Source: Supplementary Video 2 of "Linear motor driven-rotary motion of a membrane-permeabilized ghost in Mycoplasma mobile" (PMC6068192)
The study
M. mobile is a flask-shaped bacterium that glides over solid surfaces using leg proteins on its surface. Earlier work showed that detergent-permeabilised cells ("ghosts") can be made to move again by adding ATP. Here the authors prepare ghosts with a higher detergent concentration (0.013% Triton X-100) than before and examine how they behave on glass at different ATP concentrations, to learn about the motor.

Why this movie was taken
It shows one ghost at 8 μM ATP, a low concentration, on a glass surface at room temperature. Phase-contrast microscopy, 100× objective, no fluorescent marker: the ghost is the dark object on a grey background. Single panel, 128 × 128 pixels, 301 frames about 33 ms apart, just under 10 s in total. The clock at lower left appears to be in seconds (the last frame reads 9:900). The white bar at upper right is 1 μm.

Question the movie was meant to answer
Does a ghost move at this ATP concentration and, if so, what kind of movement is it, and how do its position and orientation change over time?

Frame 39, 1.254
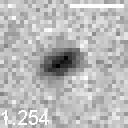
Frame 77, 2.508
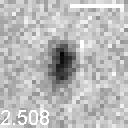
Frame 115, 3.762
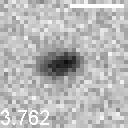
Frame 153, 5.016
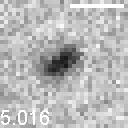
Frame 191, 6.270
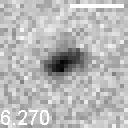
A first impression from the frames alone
The ghost stalls repeatedly at nearly the same axis direction and passes quickly through the next sector. Seen: the slow spells near 1.25-1.32, 3.37-3.63, 4.55-4.62, 6.17-6.37 and 7.03-7.19 s all have the axis leaning about 30-70 degrees clockwise of upright. The sheets show many axes at 50-75 degrees and few at 95-135. After the crowded sector the body moves on fast: about 40-45 degrees in 0.066 s at both 5.016-5.082 and 7.920-7.986 s. Inference: by turn count the denser end points down at some of these stalls (6.27, 7.06 s) and up at 3.37-3.63 s, so the barrier seems to depend on the axis more than on polarity. An anchored leg, a twisted tether or a local surface feature could supply a fixed angular barrier. Waiting for ATP at random angles would not cluster this way. Exceptions are 5.15-5.48 and 9.77-9.90 s. Sheet sampling every 0.28 s is close to one third of a turn, so counts from the sheets could be aliased.

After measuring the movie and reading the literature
Spinning cell ghost may pause at fixed headings
One permeabilised Mycoplasma mobile ghost spinning at low ATP dwelt slightly longer at the same few compass headings over twelve turns, but not at the single axis direction first proposed, and four faster ghosts in the other movies did not show it.

At 8 uM ATP this Mycoplasma mobile ghost spins clockwise about its middle. I followed it in all 301 frames, with a template that tells its two ends apart. It made 11.95 turns in 9.9 s, unevenly and with brief reversals.

The reader proposed that it stalls with its long axis leaning 30-70 degrees clockwise, whichever end leads. The matched test, other ghosts at low ATP, cannot be run here. In the other movies 0 of 4 clean rotators, all at higher ATP, show significant three- or four-fold preferred headings.

All five listed slow spells are real and near the stated axis, three with one end leading and two with the other. They are a selection, however. An unselected search found six slow runs, two of them in that sector; the longest-lasting ones include runs with the axis nearly upright. By another rule 6 of 12 long dwells are in the sector, which shuffled versions of the ghost's own movement match 15-20% of the time. The best crowded window of any direction has p=0.08. The twice-per-turn component falls from 0.115 to 0.047 when a static dark patch is modelled, and the patch alone biases a smoothly rotating simulated ghost. The axis barrier is therefore not supported. Fast moves occur all round the circle.

A weaker polar pattern remains. Dwell is modulated three and four times per turn (0.131 and 0.134; corrected p 0.07). The phase agrees with the other turns in 11 of 12 and 10 of 12 turns; shuffled tracks give corrected p of about 0.04. Simulated rotation through the same tracker does not make it. Against it, dwell profiles from the two halves of the movie correlate only 0.13, and I noticed the three-fold pattern in the same data used to test it.

Its cause is untested. Sticky contacts with the glass would do, as would tether geometry. A three-fold pattern recalls the F1-like motor the authors considered, but four-fold is as strong, there is no 120-degree peak in angular distances, and the authors say their steps were not 120 degrees.

The paper reports pauses, 34-degree steps and ATP-dependent waiting, and never relates pausing to absolute heading, though insets of Fig 2b and Fig S3 show uneven clusters. Fixed angular wells are an established idea for the flagellar motor.

Verdict: real stalls, no demonstrated axis barrier, and a marginal polar preference in one ghost. The authors' longer low-ATP records, scored by turn, would decide it.

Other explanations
1. Chance clustering of random-angle pauses in one 12-turn record: 0.35. For: corrected p 0.07 on the pooled histogram; poor agreement of halves; 0 of 4 in other ghosts. Against: turn-by-turn agreement, corrected p 0.034-0.043, although m=3 was first noticed in this same movie.
2. Tracking, pixel or background bias: 0.10. For: the patch (SD 13.5 against contrast 124) probably makes the axis component, and the body/background split is a model. Against: simulations give no m=3 or 4.
3. Axis barrier independent of polarity: 0.10. For: 5 of 5 listed spells and 6 of 12 long dwells near the sector, with both ends represented. Against: not significant (p 0.15-0.20); dwell profiles 180 deg apart correlate 0.11; m=2 recurs in 6 of 12 turns.
4. Three-fold F1-like motor, a sub-case of real modulation: 0.06. For: long dwells near 10-30, 110-150 and 210-250 deg (12 events; shuffled-track p 0.006-0.012, grouping seen first). Against: m=4 equally strong; no 120-deg peak in pairwise distances; authors report steps that were not 120 deg.
5. ATP waiting alone predicts the same as rival 1.

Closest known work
Nearest: PMC6068192 (opened, source): same ghosts, pauses and steps; no absolute-angle analysis.
PMC2759076 (opened, passages): model of flagellar-motor steps as a walk in a 26-fold potential set by absolute rotor angle; same idea of fixed angular wells, different motor and origin.
PMC11864180 (opened, passages): structure of the M. mobile F1-like twin motor with a proposed 120-deg rotation of gamma; no ghost rotation in the passages seen.
PMC8406192, PMC8262943: search results only.
Left as new: only a possible fixed-heading dwell pattern in one Mycoplasma ghost; no search hit reported it.

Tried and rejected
Single axis barrier. Duplicate or spliced frames: none; smallest frame difference 21 grey levels. Tracker-made 3-fold pattern. 120-deg step size: no pairwise peak. Centroid-only angle: 29-31 deg residual against the template, so not relied on, though its R3 and R4 are 0.18-0.20. A once-per-turn bias in two Movie 3 rotators, and a post-sialyllactose 3- and 4-fold bias (p 0.03-0.045) in one, vanished once each stretch had its own fitted centre and stops were excluded; a weak 2-fold bias (p about 0.02) stays in one ghost, and isolated m=5 or m=6 values reach p 0.03-0.04. Fig 2a alignment. Other regions were gliding, static or poorly segmented.

